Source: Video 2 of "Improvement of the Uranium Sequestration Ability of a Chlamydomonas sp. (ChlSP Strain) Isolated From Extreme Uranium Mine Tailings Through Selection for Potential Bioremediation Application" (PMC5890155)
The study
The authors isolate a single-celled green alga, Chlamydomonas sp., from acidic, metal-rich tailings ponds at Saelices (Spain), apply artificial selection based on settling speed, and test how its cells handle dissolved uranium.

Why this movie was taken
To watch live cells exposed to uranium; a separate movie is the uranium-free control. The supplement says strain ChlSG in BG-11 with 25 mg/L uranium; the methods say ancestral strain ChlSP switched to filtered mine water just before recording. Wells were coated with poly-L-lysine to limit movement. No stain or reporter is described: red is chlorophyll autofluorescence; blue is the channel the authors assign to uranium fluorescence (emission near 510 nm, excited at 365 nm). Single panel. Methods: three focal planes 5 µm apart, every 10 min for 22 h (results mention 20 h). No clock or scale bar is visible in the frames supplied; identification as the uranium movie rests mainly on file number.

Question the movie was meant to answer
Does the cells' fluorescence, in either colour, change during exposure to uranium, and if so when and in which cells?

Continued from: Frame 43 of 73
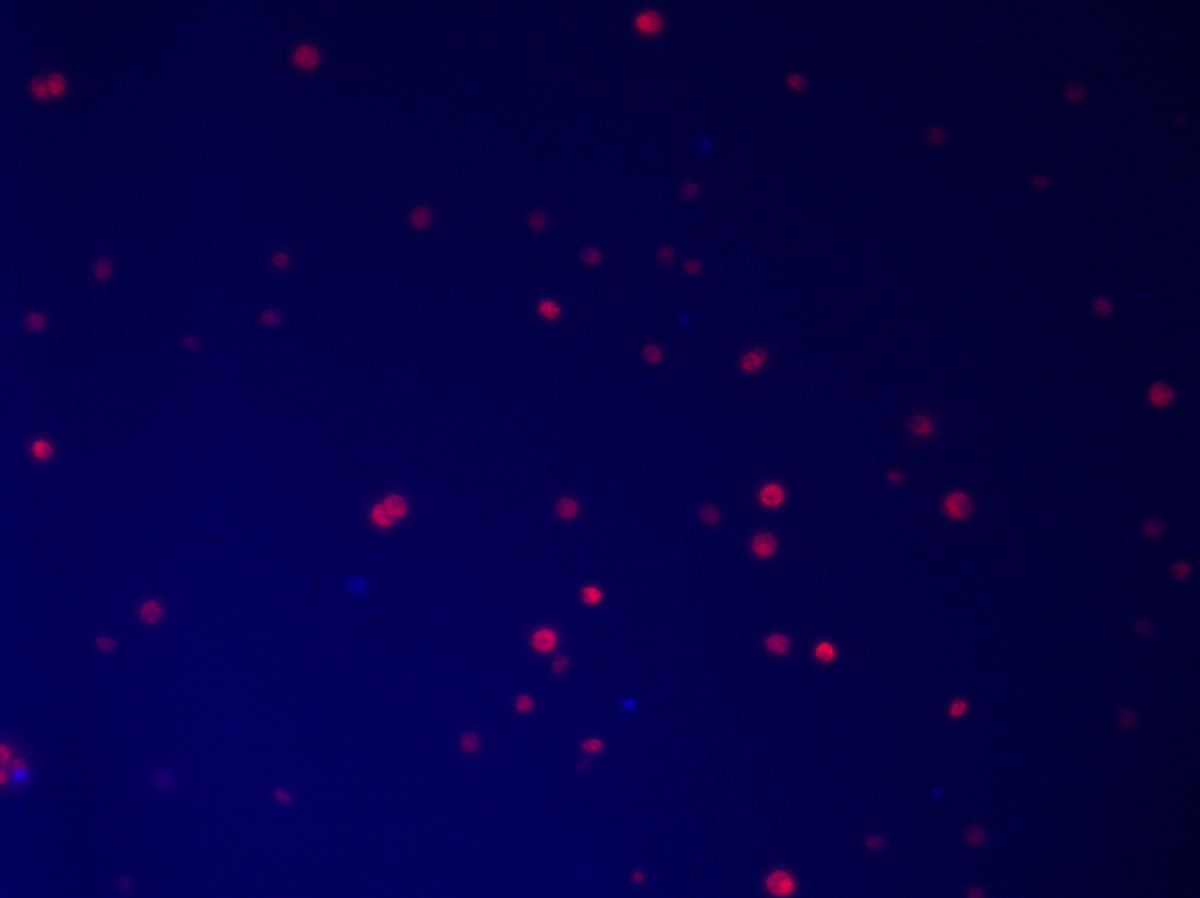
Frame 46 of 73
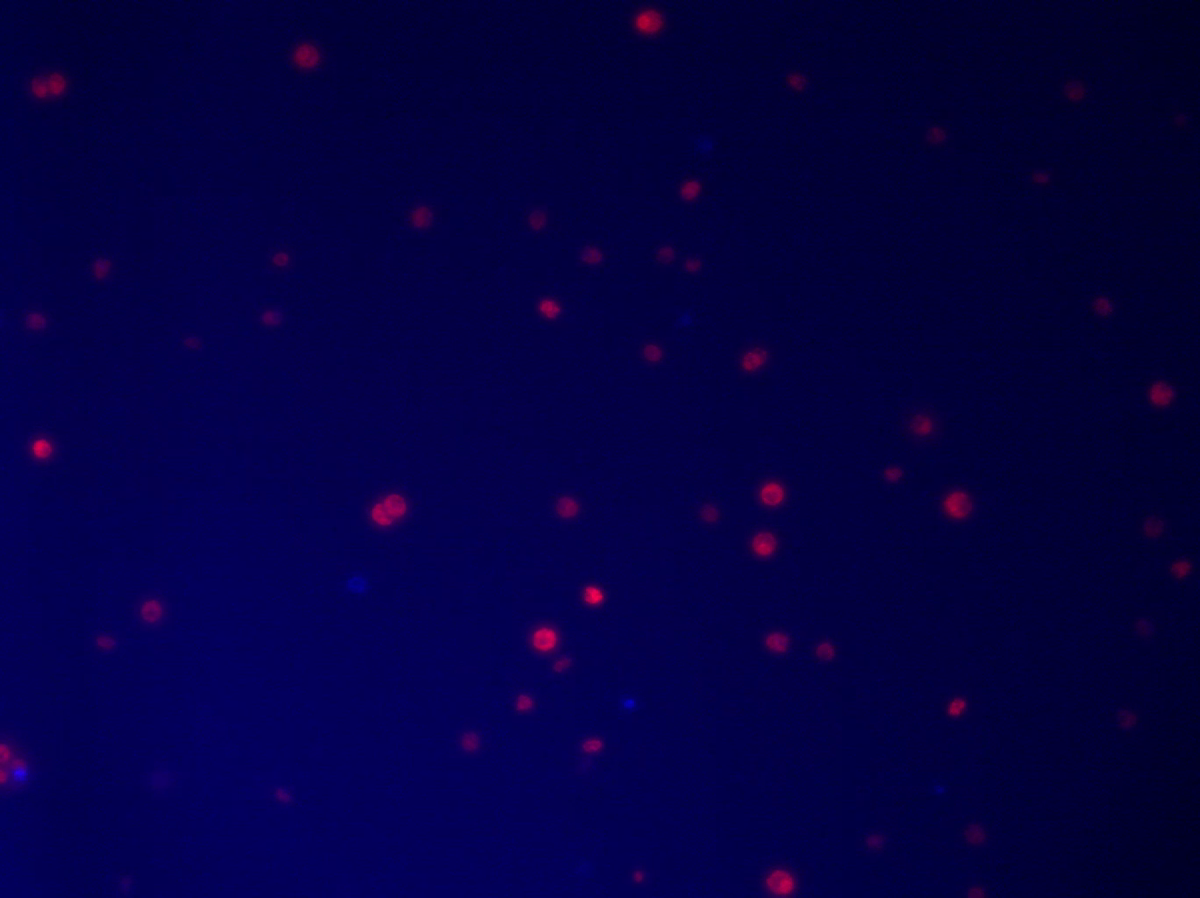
The small cell that flared twice gives up its second flare abruptly. It stays bright until the last step, then falls to a dim disc almost in place, with no uranium-channel gain. Such a drop could be mistaken for bleaching, but this cell has recovered from dimming before. A chloroplast cup turning or shifting in focus fits better, and quenching of chlorophyll fluorescence remains possible.

The cell above the brightest central one dims early and brightens again in that same last step, moving only slightly. The two cells had brightened together earlier, but they now change in opposite directions, so a shared trigger is unlikely.

A cell in the upper middle behaves like those that switched before: its chlorophyll signal about doubles and stays up, with a weak rise in the uranium channel, while its neighbours barely change. A small cell to the left of the upper middle gains uranium-channel signal with no chlorophyll change yet.

The lower elongated body is now barely visible in chlorophyll. The fading cell at the lower left stays faint without recovering, and the flaring cell's left-hand neighbour begins to dim. Both keep uranium-channel signal. Most other cells keep their pigment.

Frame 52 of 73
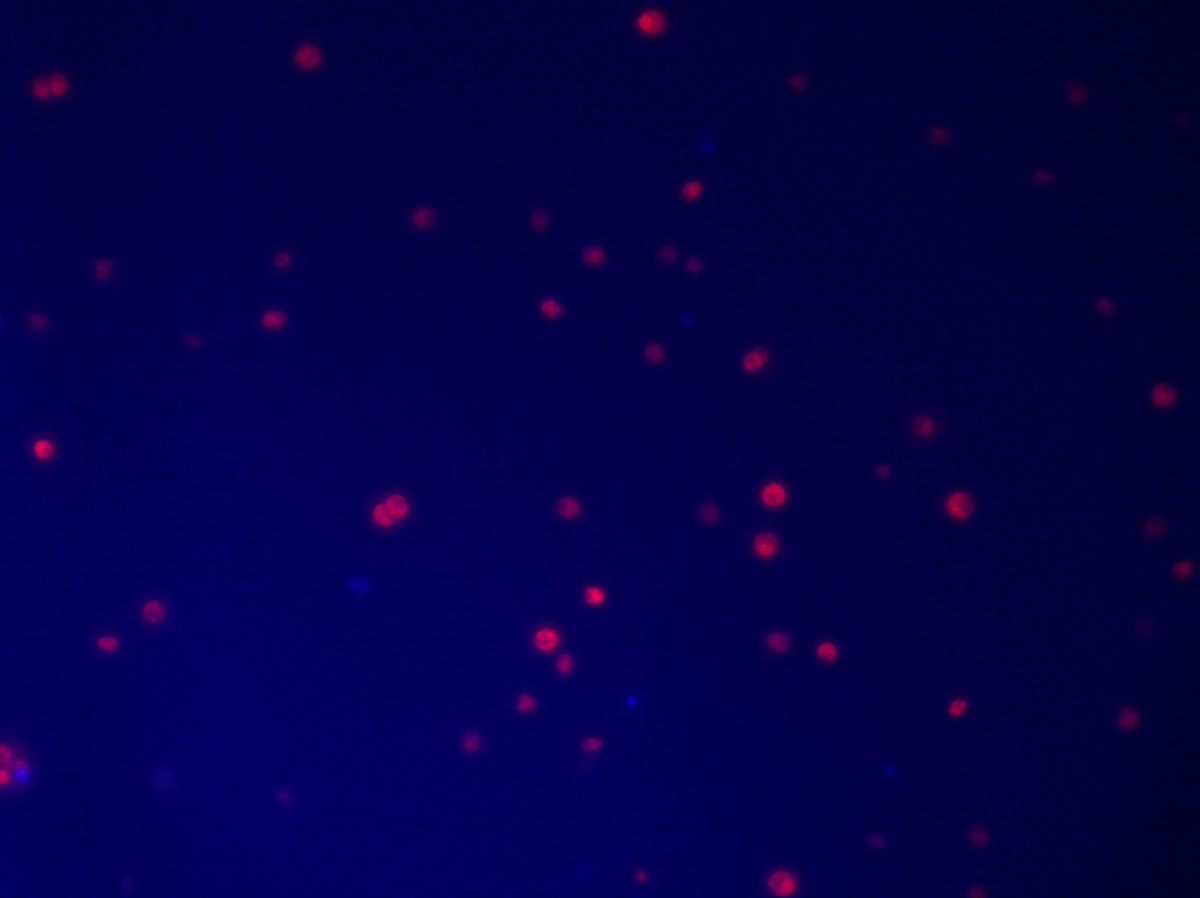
More cells switch in both channels. Four dim cells brighten separately in chlorophyll: the small one below the brightest central cell, which also turns, one at the lower right, and two on the left in the last step. Each ends the interval with weak uranium-channel signal that it lacked earlier in the exposure, and in one of the left-hand cells that signal was visible before the chlorophyll rose. Brightening in place with a gain in the other channel fits a change in the cell's state better than a turning cup alone.

The small cell right of centre flares for a third time, abruptly and barely moving, but again without uranium-channel gain, so its last drop was reversible and its flares look like a separate phenomenon. Its left-hand neighbour dims gradually in chlorophyll while its uranium-channel contrast stays roughly level, so pigment signal is now declining in a cell that had gained the other signal long before.

A faint uranium-channel body at the lower right, fixed since the start, jumps about two cell widths in the last step, so it has come loose. It could be a particle or dead cell. The fading lower-left cell has not recovered, and its uranium-channel signal is edging up.

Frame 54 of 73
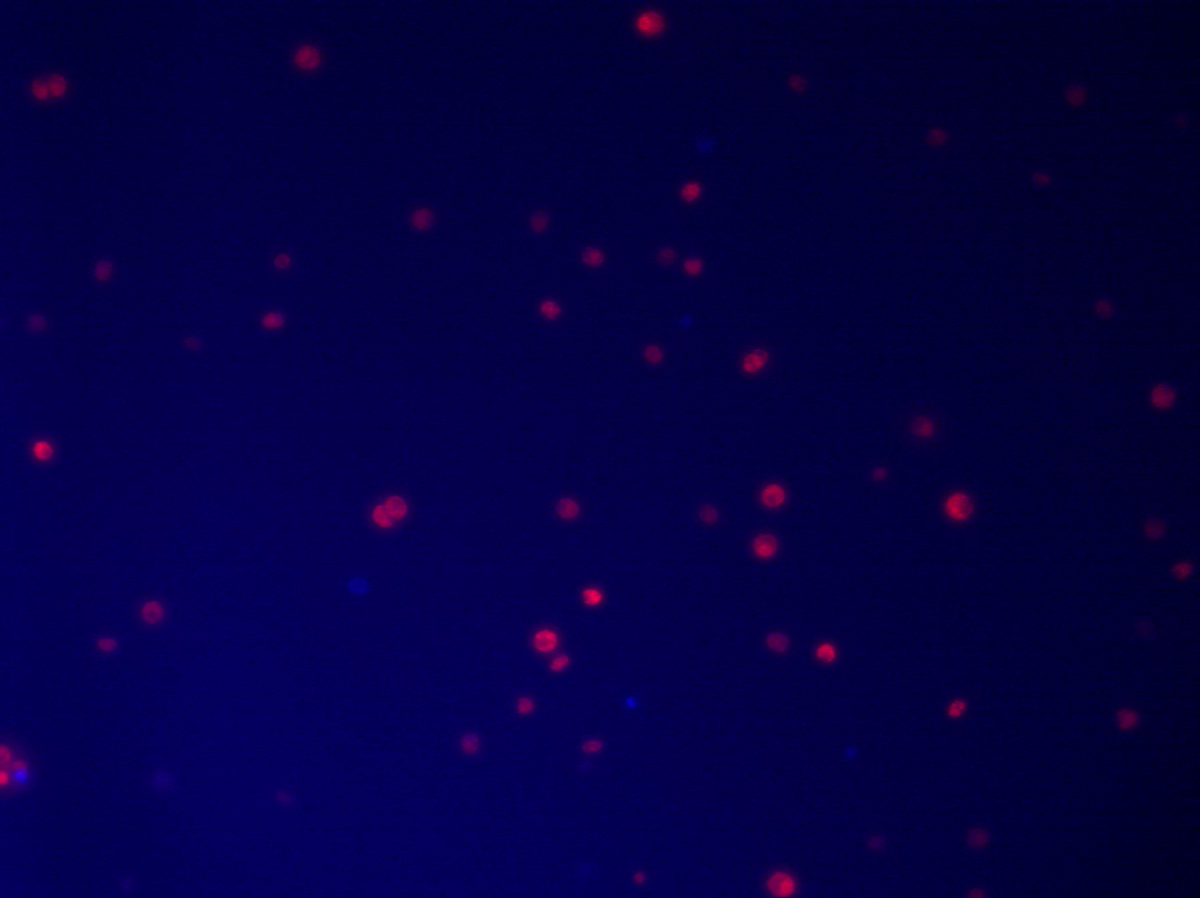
The population keeps most of its chlorophyll, and the changes again fall on single cells. The right-hand member of the close pair above the centre, which had dimmed much earlier, doubles again while its partner stays faint. Its pigment was therefore probably never lost; but it now also carries weak uranium-channel signal, so a raised fluorescence yield in a changing cell fits as well as a cup turned back into view. One of the two left-hand cells that had just brightened falls back by about 40 percent nearly in place and keeps its new uranium-channel signal, so the chlorophyll rise can be brief while the other signal stays. A pigmented cell at the lower end of the central string begins to gain uranium-channel signal with no change in its chlorophyll.

The small cell beneath the brightest central one swings to a new tilt, so it is still loosely held. The faint uranium-channel body from the lower right moves on by more than a cell width. Brownian drift, medium flow or a nudge from an unseen swimmer could each move such a loose particle or dead cell. The other bodies stay in place, and the faded lower-left cell does not recover.

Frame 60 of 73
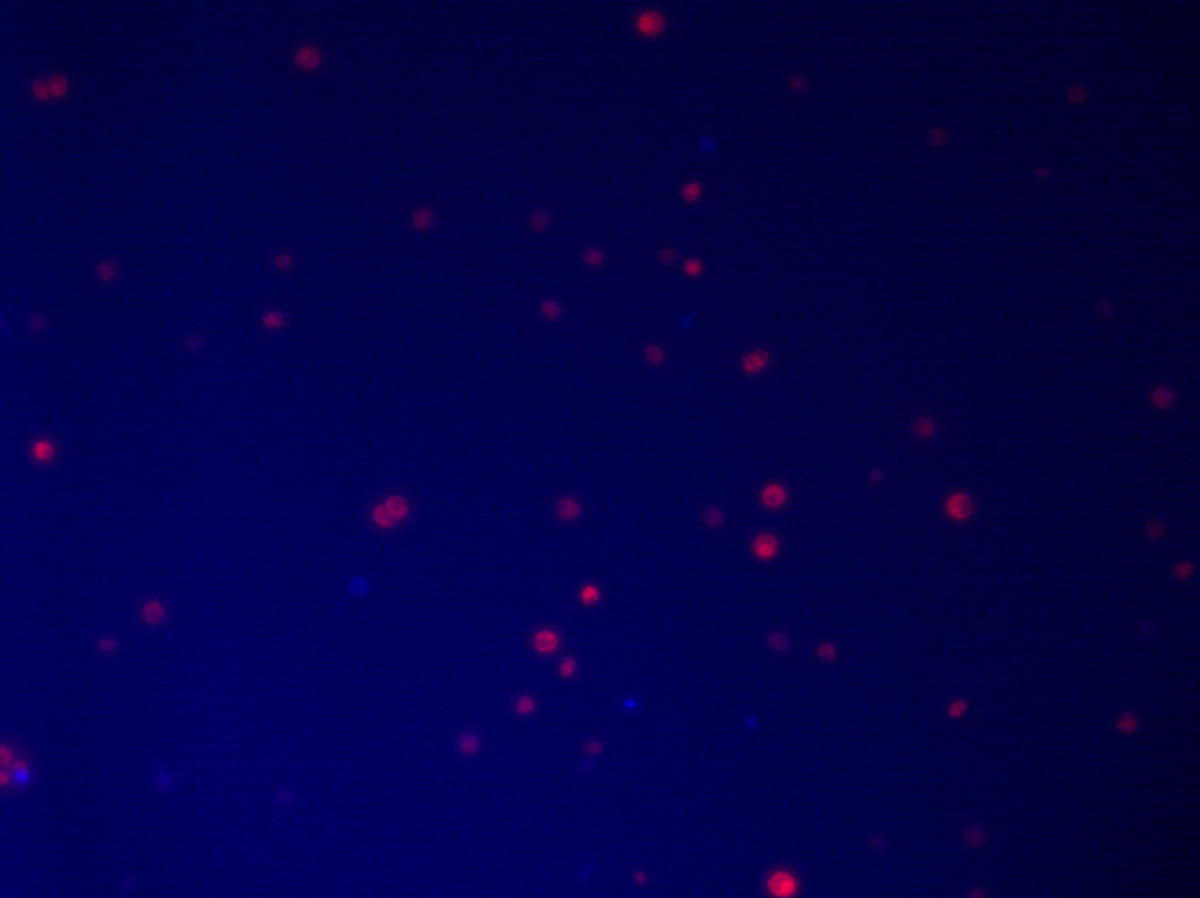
Many cells re-emit less chlorophyll light by the end, a more widespread change than the earlier single-cell fluctuations. Much of the drop, about a fifth in the typical cell, is abrupt and shared, while the large cell at the bottom brightens. A shift in focus or excitation therefore explains it better than synchronous pigment breakdown, though slow loss adds to it in some cells. The small flaring cell loses its third flare in two falls, the first with the shared drop and the second alone.

Against that, uranium-channel signal holds or rises in the cells that have it. The flaring cell's left-hand neighbour loses almost half its chlorophyll signal, much more than the typical cell, with its uranium-channel contrast kept. The cell at the lower end of the central string and another in that string brighten in the uranium channel as their chlorophyll slips a little, and the faded lower-left cell becomes a distinct uranium-channel body.

The small cell beneath the brightest central one swings upright and shifts away slightly, so it remains loosely attached. The loose uranium-channel body travels several cell widths toward the centre in steps of similar direction, favouring flow or an unseen swimmer over purely random Brownian motion.

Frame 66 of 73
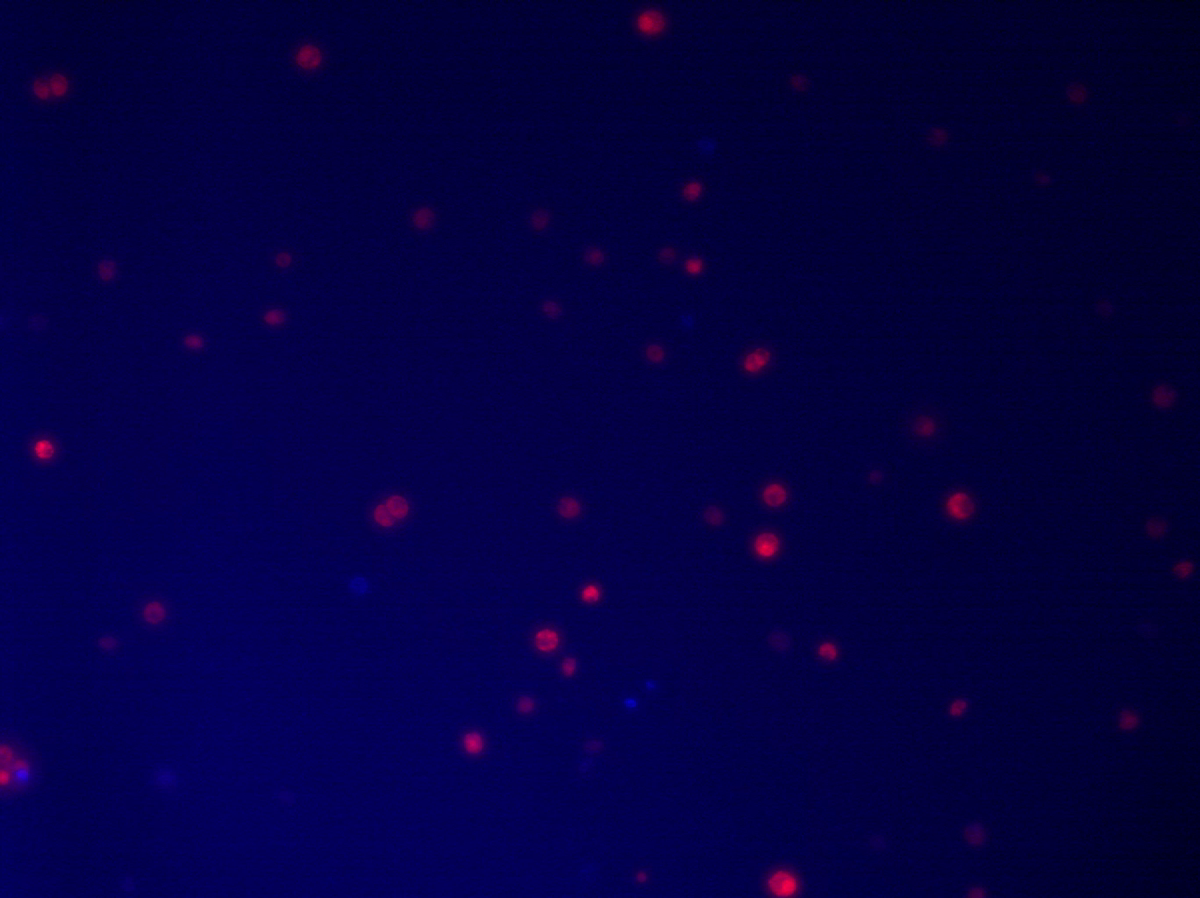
Cells are still switching in both channels. The cell at the lower end of the central string, which had been gaining uranium-channel signal while its chlorophyll stayed dim, now more than doubles its chlorophyll signal in place and keeps most of the other. A dim cell at the upper left follows the same order, with uranium-channel signal first and chlorophyll rising over the last two steps. Stronger chlorophyll makes both look like ordinary pigmented cells, but it does not erase the gain. Chloroplast turning or refocus cannot easily explain why the uranium channel changes first; altered fluorescence yield in a stressed cell can.

The small cell right of centre flares a fourth time and then gives back part of it, again without uranium-channel gain. Its left-hand neighbour fades almost to the medium in chlorophyll while still visible in the uranium channel, which favours pigment loss or quenching over defocus. The faded lower-left cell strengthens slightly in that channel.

The loose uranium-channel body approaches a fixed one, then turns sharply and passes beside it, which weakens my earlier case for flow, at least steady flow; an unseen swimmer or erratic drift remains possible. Each distinct image stands for roughly 35 minutes if the movie spans 20–22 h, so none of these changes is truly instantaneous.

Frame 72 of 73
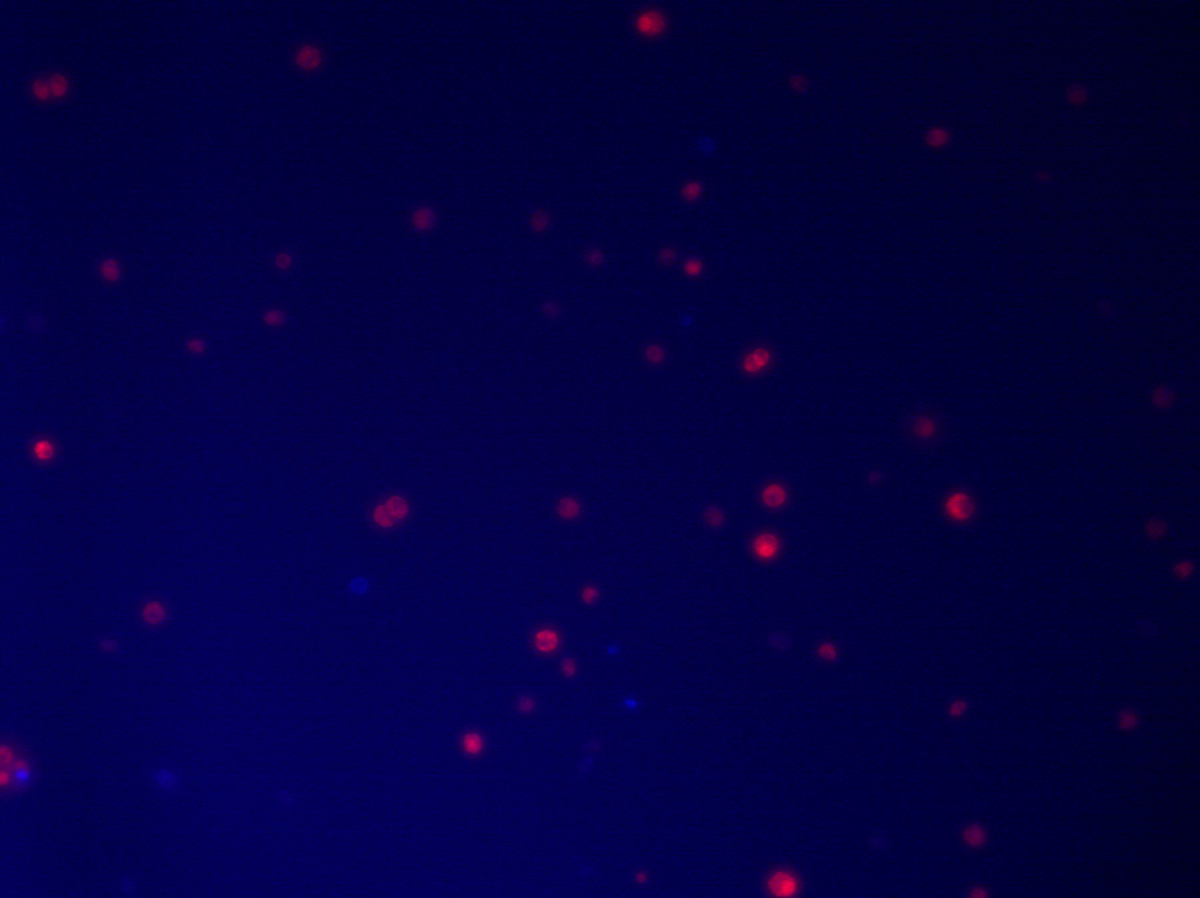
The exposure ends with cells at different stages of a staggered change, not with a population-wide loss of pigment. Dim cells at the upper right and left brighten in chlorophyll late, and one at the lower right brightens over several steps; all three now also carry weak uranium-channel signal, which in the lower-right one was rising before its chlorophyll did. At the other end, the lower-left cell is almost without chlorophyll and is now the brightest uranium-channel body that began as a pigmented cell, and the flaring cell's left-hand neighbour is a faint disc seen mainly in that channel.

The cell above the brightest central one loses much of its glow, mostly late, nearly in place and without uranium-channel gain. It has dimmed and recovered before, so turning, refocus or altered fluorescence yield fits. The flaring cell declines by about a quarter but remains visible, likewise without a gain.

The loose uranium-channel body first lingers near the fixed one, then travels away toward the pigmented cells; drift or an unseen swimmer could carry it. Many pigmented cells still show no uranium-channel gain, which does not prove they are healthy, and where a gain exists the channel cannot tell uranium from the autofluorescence of a dying cell.

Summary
Each Chlamydomonas cell carries a cup-shaped chloroplast whose autofluorescence reports retained chlorophyll, not viability. Frames come in near-identical pairs, so the movie holds 37 distinct images; times here assume they span 20–22 h (about 35 min apart). At the stated 10 min interval they would cover only 6 h. In the first steps (frames 1–4) more cells settled, and most then stayed anchored.

From frame 8 onward, single cells changed one after another. A weak uranium-channel signal appeared in a still-pigmented cell, usually at or before an abrupt rise in its chlorophyll signal, and it persisted. In many, chlorophyll then faded over hours. The lower-left cell led: both signals rose at frame 8 (about 2 h), chlorophyll was less than half its peak by 24 and nearly gone by 46, and uranium-channel signal grew clearly from about 54 to 72. Three cells switched together at frame 24 (6.5–7 h), when the field-wide drop in that channel was probably illumination. Several other cells brightened and dimmed reversibly with no uranium-channel gain.

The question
Yes, fluorescence changes in both channels, in part of the population and at staggered times. About half of the 56 cells followed gain a small, lasting uranium-channel signal: one by frame 8, about 8 by 24, 18 by 46 and 28 by 72. Twelve of these 28 end below about a third of their early chlorophyll signal, against one of the other 28. The flaring cell's left neighbour shows the order best: uranium-channel gain at 26–28, chlorophyll rise from 34, fading after 44. Because the gain comes before chlorophyll loss, fading pigment did not simply unmask it.

The uranium-free control also has a bright medium background and uranium-channel-only bodies from its first frame, so neither is specific to uranium. Its pigmented cells rarely carry such signal (at most about 6% in sampled frames, versus 20–30% here late on), and its cell count roughly doubles while this one does not. The gain is thus associated with exposure, but the channel cannot separate uranium from dying-cell autofluorescence, which replaces fading chlorophyll in non-viable cyanobacteria [PMC3247844]. Uranium-specific emission spectra or lifetimes, with a viability stain, are needed.

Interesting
1. Chlorophyll brightening marks the switch. Of 17 abrupt, lasting rises, about 12 came with a clear uranium-channel gain. A rise in fluorescence yield as photosynthesis fails would fit; in C. reinhardtii, uranium lengthened chlorophyll fluorescence lifetime and lowered non-photochemical quenching [PMC9562223]. Moderate confidence in the association, low in the cause; single-cell PAM with unmerged focal planes would test it.

2. Cells differ in persistence. Those that switched were dimmer in chlorophyll beforehand (median about 60% of the others), while a size difference was not clear, and the lower-left cell began bright. Physiological state or cell-cycle stage might set tolerance. Low to moderate confidence; follow pigment, size and switching time in both movies.

3. The small cell right of centre flares about four times without a clear uranium-channel gain and is still visible at the end, so brightening alone does not commit a cell to fading. Chloroplast orientation, focus or reversible yield changes could each produce this. The reversals are clear, their cause is not.

